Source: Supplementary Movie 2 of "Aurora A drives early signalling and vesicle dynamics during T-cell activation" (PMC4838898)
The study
The authors ask whether Aurora A, a kinase best known from mitosis, has a role when T cells are activated through the T-cell receptor. They use a chemical inhibitor (MLN8237) and gene deletion in mouse T cells.

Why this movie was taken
It compares microtubule growth with and without Aurora A. Mouse CD4+ T cells, control (WT) or with Aurora A deleted by tamoxifen treatment (KO), express EB3-GFP (white), which binds the growing plus ends of microtubules and is also found in the material around the centrosome. Cells were settled on glass coated with stimulatory anti-CD3/CD28 antibodies, with MLN8237 or vehicle present. Four panels, one cell each: top left WT, top right KO, bottom left WT + MLN8237, bottom right KO + MLN8237. Confocal; the paper's matching figure shows maximal projections of XYZ stacks. The printed clock runs 0.0 to 64.9 s over 60 frames, about 1.1 s apart (caption says 1.2 s). No scale bar.

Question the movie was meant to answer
Does losing or inhibiting Aurora A change EB3-GFP at microtubule tips in T cells on a stimulating surface, and does the inhibitor act differently in cells lacking Aurora A?

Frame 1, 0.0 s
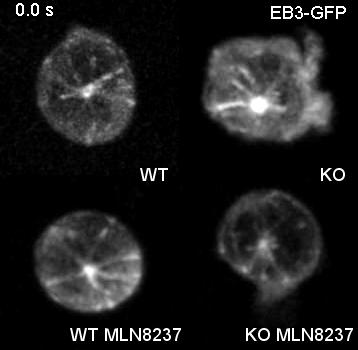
Each T cell organises its microtubules from a centrosome, with plus ends growing outward into the cytoplasm. EB3 recognises the newly added, GTP-like tubulin at a growing end and leaves as that tubulin matures, so EB3-GFP comets mark polymerisation itself. In other work, T-cell receptor engagement brings the centrosome toward the contact, where microtubules help carry signalling vesicles. The experiment asks whether Aurora A supports this growth outside mitosis; if MLN8237 works through Aurora A, it should add little in cells lacking the kinase.

All four cells already have a radial array, with EB3-GFP concentrated at one centrosomal focus and streaks leading from it, so neither deletion nor inhibitor has abolished the aster. The WT cell has two strong tracks and finer spots near its edge; the inhibited WT cell has several tracks reaching the cortex. The KO centrosome is the brightest and still has clear tracks, whereas the KO + MLN8237 cell has only short spokes around a dimmer focus. The longer streaks may be comets in file or EB3 along the microtubule lattice. Differences in reporter expression or display scaling could explain the brightness, and one still cannot give growth rates; those need comets followed over time.

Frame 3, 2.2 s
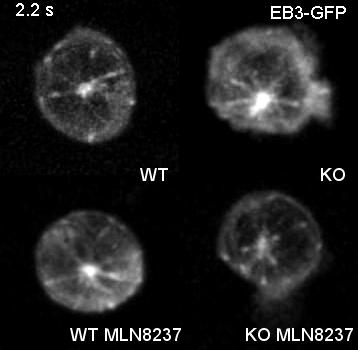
Growing plus ends are advancing and turning over on a one- to two-second scale in all four cells, so polymerisation continues without Aurora A or with MLN8237 present. In the WT cell, EB3-GFP along one arm has shifted outward and left a weaker stretch beside the centrosome. That is what a comet does as EB3 drops off maturing tubulin, and it weakens the uniform-lattice reading for this arm; the opposite arm stays nearly continuous, so it remains ambiguous. The KO + MLN8237 spokes are resolving into separate spots around the focus, probably young comets leaving it. The inhibited WT cell loses one bright arm to the cortex while another strengthens.

The KO cell changes most: two streaks fade or shift, the arm toward its protrusion lengthens, and the centrosomal focus gains a lobe. The lobe could be clustered new comets or centrosome movement. Its outline is also shifting, so some streaks may have tilted or been carried along rather than grown or stopped. Two seconds is too short to rank growth.

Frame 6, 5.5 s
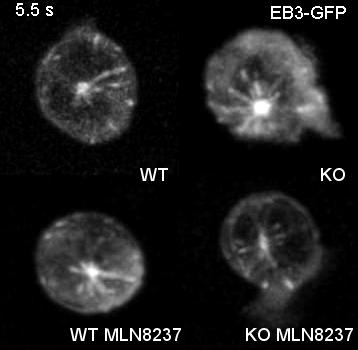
All four centrosomal arrays are renewing their growing plus ends, and several streaks now resolve as comets. In the WT cell one arm has lost its EB3-GFP, so its plus ends probably stopped growing or left the imaged volume. The ambiguous opposite arm has split into two diverging tracks, suggesting several microtubules rather than one coated lattice, while another spot has moved outward to the cortex.

The KO cell dims most spokes, then shows a fresh set of short spokes around its centrosome. EB3-GFP has shifted along one arm into the protrusion, leaving a gap behind, as advancing comets would. The lobe on the focus has gone, favouring transient clustered comets over lasting centrosome displacement.

The inhibited WT cell gains new short spokes and keeps one long track to the cortex. In KO + MLN8237, short streaks now lie clear of the focus on both sides, strengthening the young-comet reading. Growth therefore persists without Aurora A activity, but its rate remains unmeasured.

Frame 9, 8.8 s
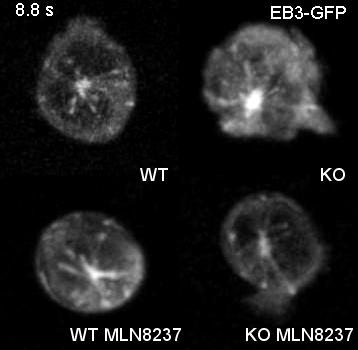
The centrosomes are launching new growing ends as older ones reach the cortex and lose EB3, and this cycle runs in all four cells. The clearest case is the KO cell: one spoke lengthens step by step away from the centrosome, then detaches from it and dims, as a comet does when EB3 leaves maturing tubulin behind. Its neighbours fade, and the protrusion's streak weakens.

The KO focus also elongates and moves along with much of the cell. My earlier preference for clustered comets over centrosome movement was too simple, since both may contribute.

In the WT cell the diverging tracks fade while two new streaks leave the centrosome on another side; a cortical spot barely moves, perhaps a stalled end or repeated arrivals. The inhibited WT cell sends a short spoke outward until it separates from the focus. In KO + MLN8237, a track extends from the focus to the neck of the protrusion, so long growth is still possible there. One example per condition cannot rank speeds.

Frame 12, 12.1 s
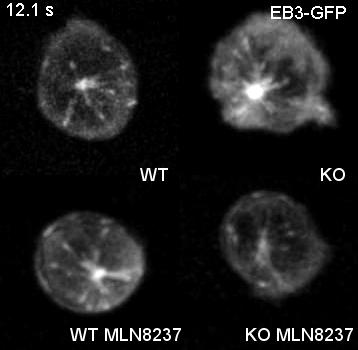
Growing plus ends are carrying polymerisation outward from the centrosome in all four cells. The WT cell now gives the cleanest example: its two young streaks advance on diverging paths, one nearly reaching the cortex, each tip covering roughly a tenth of the cell's width in 3.3 s. If this cell is 8–10 µm across (a guess), that is about 0.24–0.30 µm/s, close to the 0.3 µm/s used for growth in a model of activated Jurkat T cells [PMC7817182]. The cortical spot still barely moves, favouring a paused end or another cortical EB3 accumulation over a single freely growing end.

The KO centrosome keeps launching: one spoke is replaced by EB3-GFP farther out while fresh short spokes form behind. Its focus becomes rounder again, so the elongation was transient.

In the inhibited WT cell, two comets travel outward along neighbouring paths from the centrosome, while the arm to the opposite side persists, perhaps fed by successive ends. EB3-GFP dashes also lie along its cortex, parallel to the edge. In KO + MLN8237, the long track loses its bright tip as the protrusion withdraws or leaves the imaged volume, so that loss need not mean growth failed.

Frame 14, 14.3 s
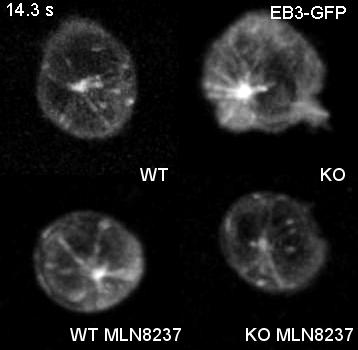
The centrosomes keep sending out successive growing ends, often along a path an earlier one took. In the WT cell the two outgoing comets reach the cortex, where one dims to spots; a fresh streak follows behind the other, and short forked spokes lengthen from the focus on another side.

The KO centrosome moves toward the nearer cell edge, farther than the drifting cell outline, so some of the motion is its own. Several nearly parallel tracks now span that short gap to the cortex. Cortical pulling on microtubules could do this, but cell shape change could too. Curved bands skirt a dark region, probably the nucleus, toward the protrusion.

In the inhibited WT cell a comet continues outward toward the cortex while a second streak follows it out of the centrosome, so the arm fills in along its whole length. In KO + MLN8237, a long track to the cortex sharpens on the path that had dimmed, so ends still reach the edge there, although this cannot show whether the earlier end had stopped or merely left the imaged volume.

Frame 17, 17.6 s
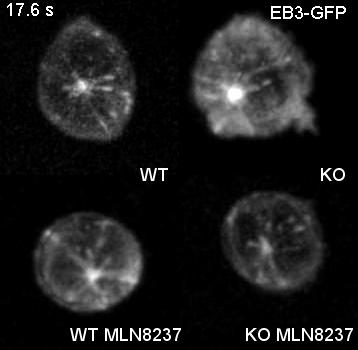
The growing ends launched earlier are finishing their runs near the cortex. In the inhibited WT cell, the long arm's tip advances until it sits just inside a bright cortical spot. That spot was already there as a dash along the edge before the tip arrived, so it marks a different end or EB3 accumulation. The shaft behind the tip then dims as EB3 drops off. New short spokes form around its centrosome, which shifts slightly inside a nearly stationary outline, so such mobility is not peculiar to the KO cell. The KO + MLN8237 long track also reaches the cortex before fading, while comets on the cell's other side move outward.

In the WT cell the forked spokes become two separated comets, moving at about the pace of the earlier pair.

In the KO cell one comet detaches, advances, then nearly stalls. A neighbouring streak seems to leap ahead, but it meets a spot already there, so this is probably several ends on similar paths, not one fast end. The parallel tracks break into dashes, and the centrosome now merely follows the drifting cell, suggesting its approach to the cortex has paused.

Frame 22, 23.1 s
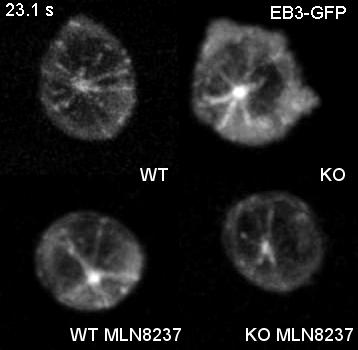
The KO centrosome sends out a renewed set of thick arms, so a cell without Aurora A can still rebuild a strong aster within seconds. The arm to the nearer cortex fills almost its whole length in about a second, several times the pace of the comets measured in WT. It is therefore probably existing tracks gathering, tilting or shifting into view, not one growing end. Two other arms lengthen more gradually toward the rounding cell edge. They stay attached to the focus, which fits bundles carrying several ends, or EB3 on the lattice. The centrosome does more than pause: relative to the cell it backs away from the nearer edge by somewhat under a tenth of the cell's width, although the changing outline contributes.

In WT, the paired comets finish their run to the cortex and leave faint tracks, while short streaks now lie outward on the opposite side. The inhibited WT cell loses its cortical spot and rebuilds a bright arm in roughly the same direction. In KO + MLN8237, a long spoke extends from a few dashes and spots move outward from the focus at only about 2% of the cell's width per second, against about 3% for the WT pairs, so growth persists but these ends look slower.

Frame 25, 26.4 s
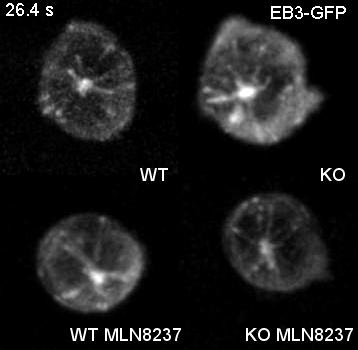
The KO cell is clearing its thick arms from the centrosome outward. One arm separates from the focus and its EB3-GFP moves on to the cortex, where it fans into two faint streaks. Its neighbour dims within about a second, then a new cluster leaves the focus along nearly the same path, covering roughly a tenth of the cell's width in 2.2 s. That is at the fast end of the WT comets, and this broad spot probably contains several ends. The turnover favours successive comets over EB3 on the lattice for those two arms. The arm to the nearer cortex persists, probably being refilled.

In WT, the paired cortical tracks fade while the focus brightens and sends out new short spokes on the opposite side. The inhibited WT cell's long arm dims, and EB3-GFP gathers at the cortex where other spokes lead. In KO + MLN8237, new spots and dashes reach the cortex opposite a re-emerging protrusion, so ends still complete their runs there.

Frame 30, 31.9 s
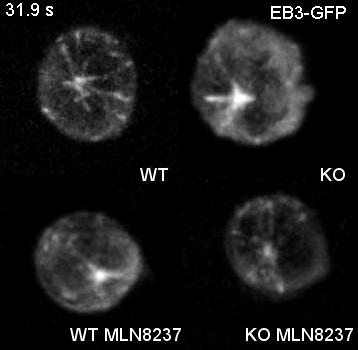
Overlapping waves of growing ends keep leaving the centrosomes. In the KO cell, the arm toward the nearer cortex dims at its outer end before a thick new front emerges and advances about a thirteenth of the cell's width in 2.2 s. This pace, close to the WT comets, supports refilling by successive ends. The cluster on the neighbouring path reaches the cortex, then that arm dims, while a third comet moves out and stalls, probably pausing before it loses EB3.

In WT, the short spokes become comets reaching the cortex, and radial streaks now line much of the cell edge as new spokes surround a dimmer focus. A cluster in KO + MLN8237 travels from the centrosome to a bright cortical spot, leaving its path dim. The inhibited WT cell loses its long arm but keeps the one on the side toward which its centrosome has been drifting, so its EB3-GFP becomes lopsided. The outline there hardly moves, so the centrosome is shifting within the cell. KO arms are thicker than WT arms, but reporter level or bundling could explain that without faster growth.

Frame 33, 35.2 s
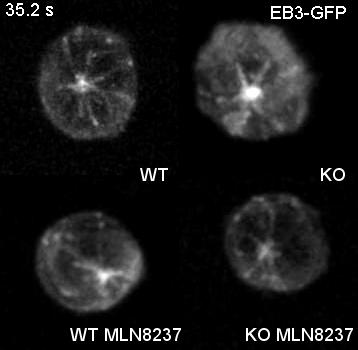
The KO cell is redirecting its EB3-GFP from one side of the aster to another. The arm to the nearer cortex frays into several fine tracks and then clears. Its neighbour reaches the cortex and fades, supporting the view that thick KO arms contain several ends. Two new arms then form elsewhere around the focus. One lengthens by about a tenth of the cell's width in 2.2 s, at the fast end of the WT comets; the other begins as a detached dash, probably entering the imaged volume. As the old arm clears, the centrosome moves away from that cortex. This would fit weakening cortical pull, though the cell is also changing shape.

In WT, a spoke becomes a comet advancing roughly a sixth of the cell's width in 3.3 s, if it is one end, so WT pace varies too. In inhibited WT a long arm reappears almost within one frame; its outer tip lies little beyond spots already there, so it probably filled in or came into view rather than growing as one end. KO + MLN8237 breaks up its cortical spot, and short spokes form again around its focus. Its comets followed so far average about 2% of the cell's width per second, against nearly 3% in WT, a modest gap from one cell each.

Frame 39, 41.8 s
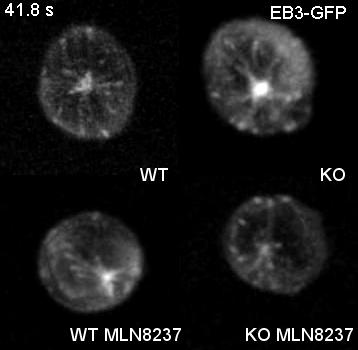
Centrosomes in all four cells are replacing one wave of growing ends with another, and the KO cell shows a full cycle. EB3-GFP on its two new arms gathers into spots at the outer ends within about a second, then the arms shrink to stubs as those ends probably stop growing or leave the imaged volume. Ends then regrow in roughly one of these directions, lengthening by about a tenth of the cell's width in 2.2 s, at the fast end of the WT range. A thick arm briefly returns toward the side that had cleared and leaves a spot near that cortex, so the clearing was temporary. Other spots line the edge that is now closest to the centrosome. Relative to the cell the centrosome has moved a little farther from its earlier edge, while the outline reshapes, so pulling and shape change cannot be separated.

In WT, the comet reaches the cortex and ends as a bright spot, while the dimmer focus bears new spokes. The inhibited WT cell replaces its single long arm with several fine tracks on the same side, so separate ends share that route. KO + MLN8237 keeps a long track and gains cortical spots, again showing that ends can reach the edge.

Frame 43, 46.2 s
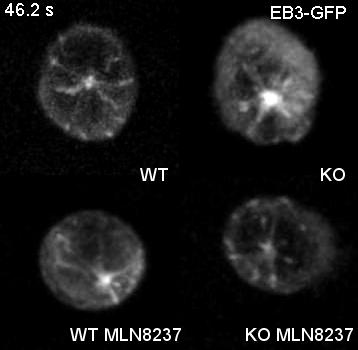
The centrosomes are reseeding their asters with growing ends, and the KO cell shows one arm forming from its start. A small bulge on the centrosome becomes a spoke toward the edge now closest to it. The spoke lengthens slowly for about a second, then in the next frame joins EB3-GFP already waiting near the cortex, so that last jump probably includes a second end. A comet on another side separates from the focus, while a patch elsewhere barely moves relative to the centrosome, probably paused or clustered ends.

In WT, short spokes become long arms, one reaching the cortex. The two most prominent tips advance about an eighth to a sixth of the cell's width in 4.4 s, so WT is not visibly faster than the KO arms. The inhibited WT cell completes a short arm to the cortex as its finer tracks gather EB3-GFP near the opposite edge. In KO + MLN8237, a new spoke extends toward the cortex and spots appear on the formerly sparse side, showing that growth continues there too.

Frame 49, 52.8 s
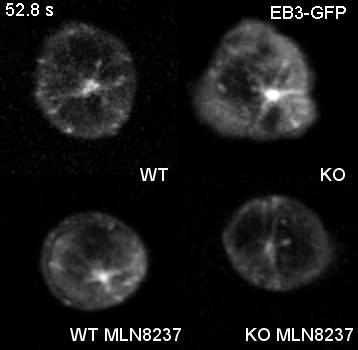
The KO cell turns over most of its growing ends within about six seconds. An arm on the side now close to the cortex lengthens by about a tenth of the cell's width in 2.2 s, reaches the edge, then breaks away from the centrosome and leaves EB3-GFP clusters near the cortex. A new arm beside it grows out at a similar pace. The patch I thought was paused disperses, which fits ends losing EB3. The cell bulges on the far side, so the centrosome becomes off-centre partly through shape change.

In WT, the long arms separate from the focus and reach the cortex while a new spoke becomes a detached comet. The focus elongates, probably because new ends crowd around it, and also drifts toward one side of an almost stationary outline.

The inhibited WT cell keeps refilling its shortest arm before it fades, and short spokes surround a dimmer focus. In KO + MLN8237, a spot moves clear of the centrosome and long tracks persist as the protrusion retracts, so growth still continues.

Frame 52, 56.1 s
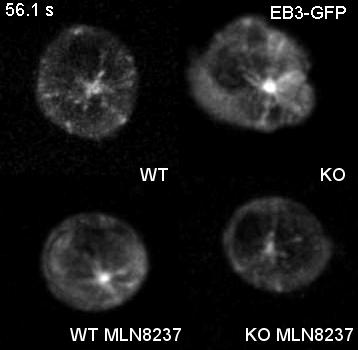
Growing ends keep escaping the centrosome without Aurora A, even with MLN8237 present. The clearest evidence is in KO + MLN8237, where the spot that had left the focus moves steadily outward, covering about an eighth of the cell's width in 3.3 s. This matches a brisk WT comet, so the machinery can still work at WT speed here. It is, however, among the fastest ends in this cell, where most earlier comets moved about half as fast, so it does not represent the average. Fresh spots follow behind it, while the long track on another path weakens to a shorter spoke.

In the KO cell, the newest arm toward the close cortex reaches the edge, then spreads into a dim fan as its EB3-GFP disperses, probably over several microtubules. Fine spokes lengthen over the dark, probably nuclear, region, and another arm separates from the focus and reaches the cortex. The centrosome mostly follows the shifting cell.

The WT cell's elongated focus resolves into short spokes and spots, supporting crowding by new ends. The inhibited WT centrosome also rebuilds arms toward its nearer edge.

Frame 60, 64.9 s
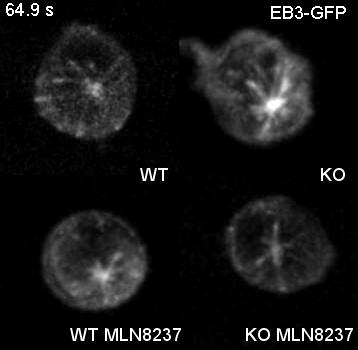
The KO cell empties one set of growing ends and launches another, ending the movie with a strong aster despite lacking Aurora A. Its earlier arms reach the cortex and fade, leaving an elongated focus with few spokes, then three thick arms appear within 2.2 s. That first rise outpaces the comets, so several ends together, or arms tilting into view, is likelier than single-end growth. The arm over the nuclear region then lengthens at about comet pace. The cell also extends a protrusion, and the centrosome shifts largely with the body.

In WT, comets leave the focus and reach the cortex on several sides; its centrosome now sits about a sixth of the cell's width from where it lay at 32 s, inside a steady outline. The inhibited WT cell extends a new arm from a dimmer focus. In KO + MLN8237, the steady comet nears the edge and fades, a follower does likewise at a similar pace, then spokes lengthen on other paths.

Aurora A is thus not essential for plus-end growth here, and the inhibitor does not block it in KO. Over the whole movie, though, comets in KO + MLN8237 average about a quarter slower than in WT, a difference that one cell per condition cannot assign to genotype, drug or cell shape.

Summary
Each T cell nucleates microtubules at its centrosome and extends their plus ends toward the cortex. EB3-GFP binds freshly polymerised ends and drops off as tubulin matures, so moving comets report growth. All four cells had an aster at 0 s and kept renewing it until 64.9 s. In WT, paired comets advanced about a tenth of the cell's width in 3.3 s around 12 s, then reached the cortex and faded as others followed. The KO centrosome repeatedly launched thick arms, around 23, 44 and 63 s; their breakup into finer tracks suggests several ends on similar paths. Inhibited WT replaced one long arm with several fine tracks by 41.8 s, then grew another arm by 64.9 s. In KO + MLN8237, long tracks repeatedly formed, and most comets moved slowly, although one ran at WT pace around 53–56 s. The KO cell changed shape most, so some arm movement there was transport or tilting rather than polymerisation.

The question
The movie answers this partly. Neither deletion nor inhibition abolishes EB3-GFP at growing tips: comets leave the centrosome in KO (23–26 and 44–46 s), inhibited WT (14–18 s) and KO + MLN8237 (53–56 s). A modest speed difference is visible. Outward comets averaged about 3.0% of the cell's width per second in WT (48 followed), 2.8% in inhibited WT (21, not distinguishable from WT) and 2.2% in KO + MLN8237 (25). The KO cell gave too few separable comets for an average; its arm fronts advanced at about 3.5–5%, no slower than WT. The slower, dimmer KO + MLN8237 array could reflect combined loss of Aurora A activity, an off-target effect (MLN8237 is among the less selective Aurora A inhibitors against Aurora B [PMC4685510]), reporter level, or ends growing in depth and foreshortened by projection. One cell per condition cannot choose, nor show whether the drug acts through Aurora A; that needs tracking across many cells.

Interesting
First, successive ends reuse the same paths, clearest in KO at 23–32 s. Existing microtubules may guide new growth, or shrunken ones may regrow. I am fairly sure of the repetition, not its cause. Imaging EB3 with a tubulin label would separate these possibilities.

Second, centrosomes wander inside nearly stationary outlines, with or without the drug. The inhibited WT centrosome drifts by roughly a sixth of the cell's width between 0 and 41.8 s, then moves back slightly; the untreated WT centrosome moves just as far between 32 and 64.9 s, and the KO one about twice as far in a reshaping cell. Cortical pulling or unequal pushing could do this. The shifts are clear, their cause is a guess, and the WT control argues against blaming the drug. Dynein inhibition or laser cutting of one side's microtubules would test it.

Third, inhibited WT shows curved bands and EB3-GFP dashes parallel to its edge from about 9 s onward. Ends may turn and keep growing along the cortex; in activated Jurkat cells, ends reaching the edge mostly pause or buckle, and circular bundles form when growth is excessive [PMC7817182]. Membrane folds or projected depth could mimic the bands. I am moderately sure they exist, less sure they are microtubules. Thin-section imaging with tubulin and membrane labels, in treated and untreated cells, would tell.

